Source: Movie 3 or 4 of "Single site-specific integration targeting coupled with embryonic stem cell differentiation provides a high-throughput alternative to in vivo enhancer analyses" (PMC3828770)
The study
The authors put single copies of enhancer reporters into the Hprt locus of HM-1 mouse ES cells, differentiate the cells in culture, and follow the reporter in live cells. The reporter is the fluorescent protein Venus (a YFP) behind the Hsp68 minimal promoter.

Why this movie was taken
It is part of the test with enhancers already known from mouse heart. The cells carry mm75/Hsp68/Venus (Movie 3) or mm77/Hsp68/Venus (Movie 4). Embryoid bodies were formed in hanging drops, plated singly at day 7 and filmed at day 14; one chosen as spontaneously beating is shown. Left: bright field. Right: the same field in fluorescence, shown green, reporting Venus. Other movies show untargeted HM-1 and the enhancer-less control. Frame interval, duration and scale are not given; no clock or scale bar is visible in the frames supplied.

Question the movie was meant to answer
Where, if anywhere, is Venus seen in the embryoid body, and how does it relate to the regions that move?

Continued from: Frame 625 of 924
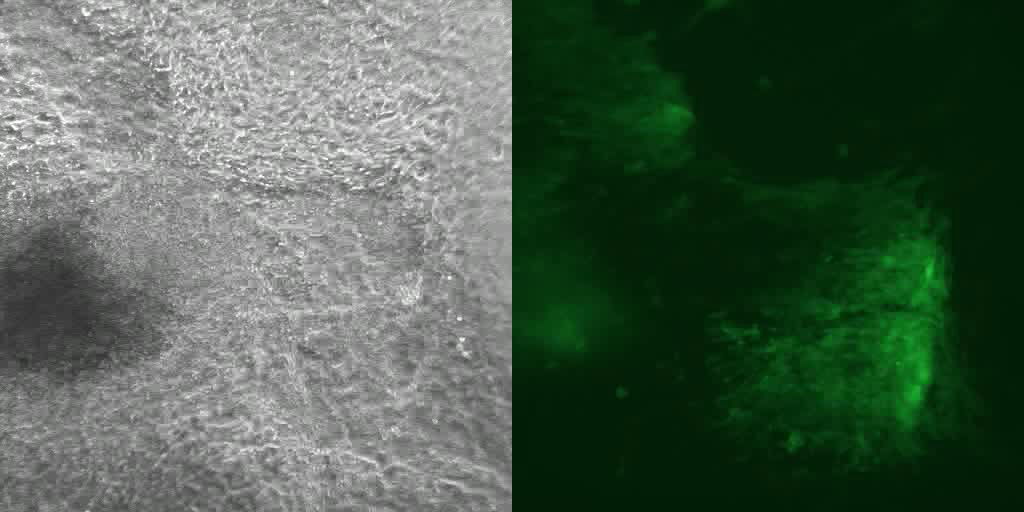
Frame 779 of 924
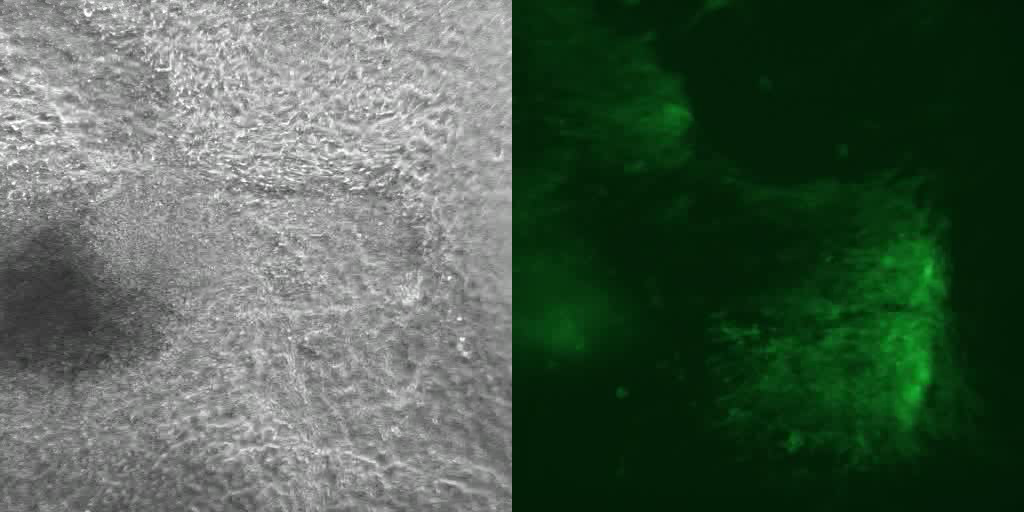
The outgrowth has made about 18 more beats and returns to the same resting length. Around frame 773 the cluster inside the margin jumps toward the core and the marginal granules follow less than half as far; by frame 775 both are back, and frame 779 matches frame 625.

One beat is sampled too sparsely to time, but many beats caught at different moments can be laid over each other. The composite shows shortening taking about 15% of the cycle and recovery a fifth to a third, as is usual for cardiomyocytes, because calcium release is faster than its clearance and crossbridge detachment. In the same composite the weaker patch starts to pull about an eighth of a cycle before the large one. That delay fits excitation spreading from one group toward the other.

Venus along the outer margin continues to rock with each cycle. The labelled margin is therefore part of the moving tissue, but its outermost edge is probably towed, so which labelled cells pull remains unresolved.

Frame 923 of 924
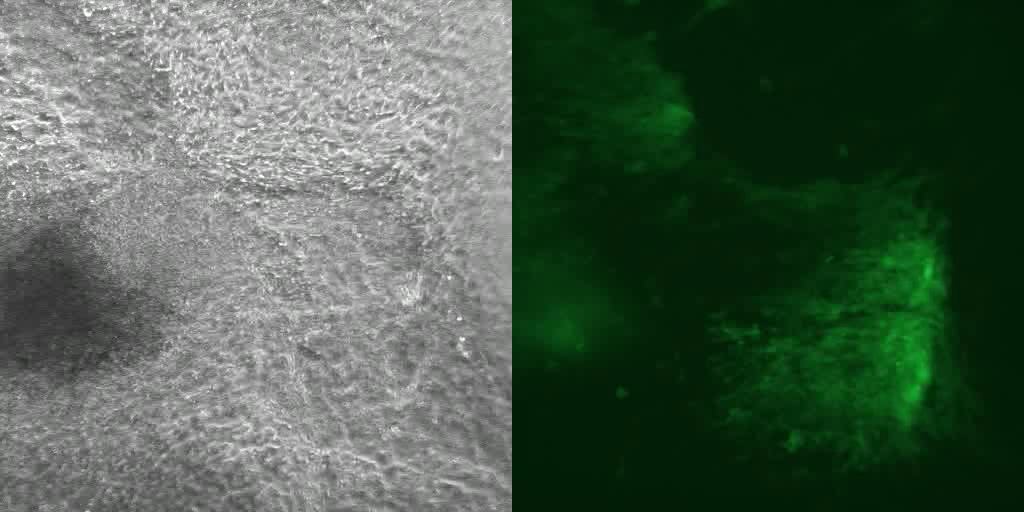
The outgrowth is still beating at the end of the movie, after about 17 more beats, and its resting posture matches frame 779. Around frame 917 the cluster inside the margin pulls toward the core and the marginal granules follow about a third as far; both are back by frame 919. About 108 beats have passed in all, each lasting close to 8.5 frames, with no detectable slowing, weakening or lasting displacement.

Both Venus patches coincide with contraction. The large patch is where the pull from its margins converges, and the weaker patch shortens within itself slightly earlier in every cycle, at the same rate. Excitation probably passes between them through coupled cells, or both follow a third site; dark tissue between them moves too, probably by being towed. The core neither moves nor carries moving fluorescence, so its glow remains ambiguous.

Venus rocks with the beat and has faded by about a tenth since frame 1, probably through bleaching, so it is a live recording and not a still image. Assigning force to individual labelled cells would still need truly simultaneous channels or a cardiomyocyte marker.

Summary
This day-14 embryoid body holds two groups of contracting cells, probably coupled cardiomyocytes, that beat steadily at one rate in an elastic outgrowth. About 108 beats occur, each close to 8.5 frames, with no slowing, lasting shortening or migration. In each beat the weaker Venus patch shortens first, its edge pulling away from the large patch (clear at frames 39, 47 and 125). About an eighth of a cycle later the large patch shortens: the cluster inside its margin pulls toward the core (frames 5, 91, 467, 619), marginal granules follow less than half as far, and tissue on the core side moves slightly the other way, so the pull converges inside the patch. Beats laid over each other show shortening in about 15% of the cycle and recovery in a fifth to a third, as expected if calcium is released quickly and cleared more slowly. Each captured image is held for about three frames, so some stillness between neighbouring frames is only repetition. Venus rocks with the beat in both patches and fades by about a tenth, probably through bleaching. Its rhythm drifts against the bright-field one by about 3%, so the channels were probably recorded at different times.

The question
Venus fills a large patch, brightest at its outer margin, and a weaker separate patch, with an ambiguous glow over the still core. Both patches coincide with beating tissue, and labelled cells themselves move, so the enhancer is active in or near contractile cells. The match is regional: outer tissue and the dark tissue between are also moved, probably towed, and motion does not show which labelled cells pull. In the two companion movies that, by their order, are the untargeted and enhancer-less controls, no comparable fluorescence appears; one beats clearly, so the patches are not simply glow from beating tissue, though display settings may differ. Nothing in the frames themselves tells mm75 from mm77.

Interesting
1. The beat is regular, and the unevenly spaced marks in the kymograph come from sampling each beat only two or three times. I am confident of the regularity. The true rate is unknown because the frame rate is; in other wild-type mouse embryoid bodies foci beat at about 60–70 per minute by days 15–16 [PMC5744947]. Recording at a known, faster rate would settle it.

2. The weaker patch leads the large one at a fixed delay. It may contain the pacemaker, lie nearer to it, or be linked by a hidden bridge of conducting cells; separate clusters with a shared rate by chance are unlikely. I am confident of the order and unsure of the route. Calcium or voltage imaging, a cut between the patches, a gap-junction blocker, and HCN4 and connexin staining would test it.

3. Venus is brightest near the margin, just outside or overlapping the zone that shortens most, and its streaks run roughly along the pull. Cells may align with force, and margin brightness may reflect stacking. This is tentative. Confocal depth imaging, sarcomere staining and simultaneous Venus and motion tracking, with blebbistatin applied during differentiation, would test both ideas.

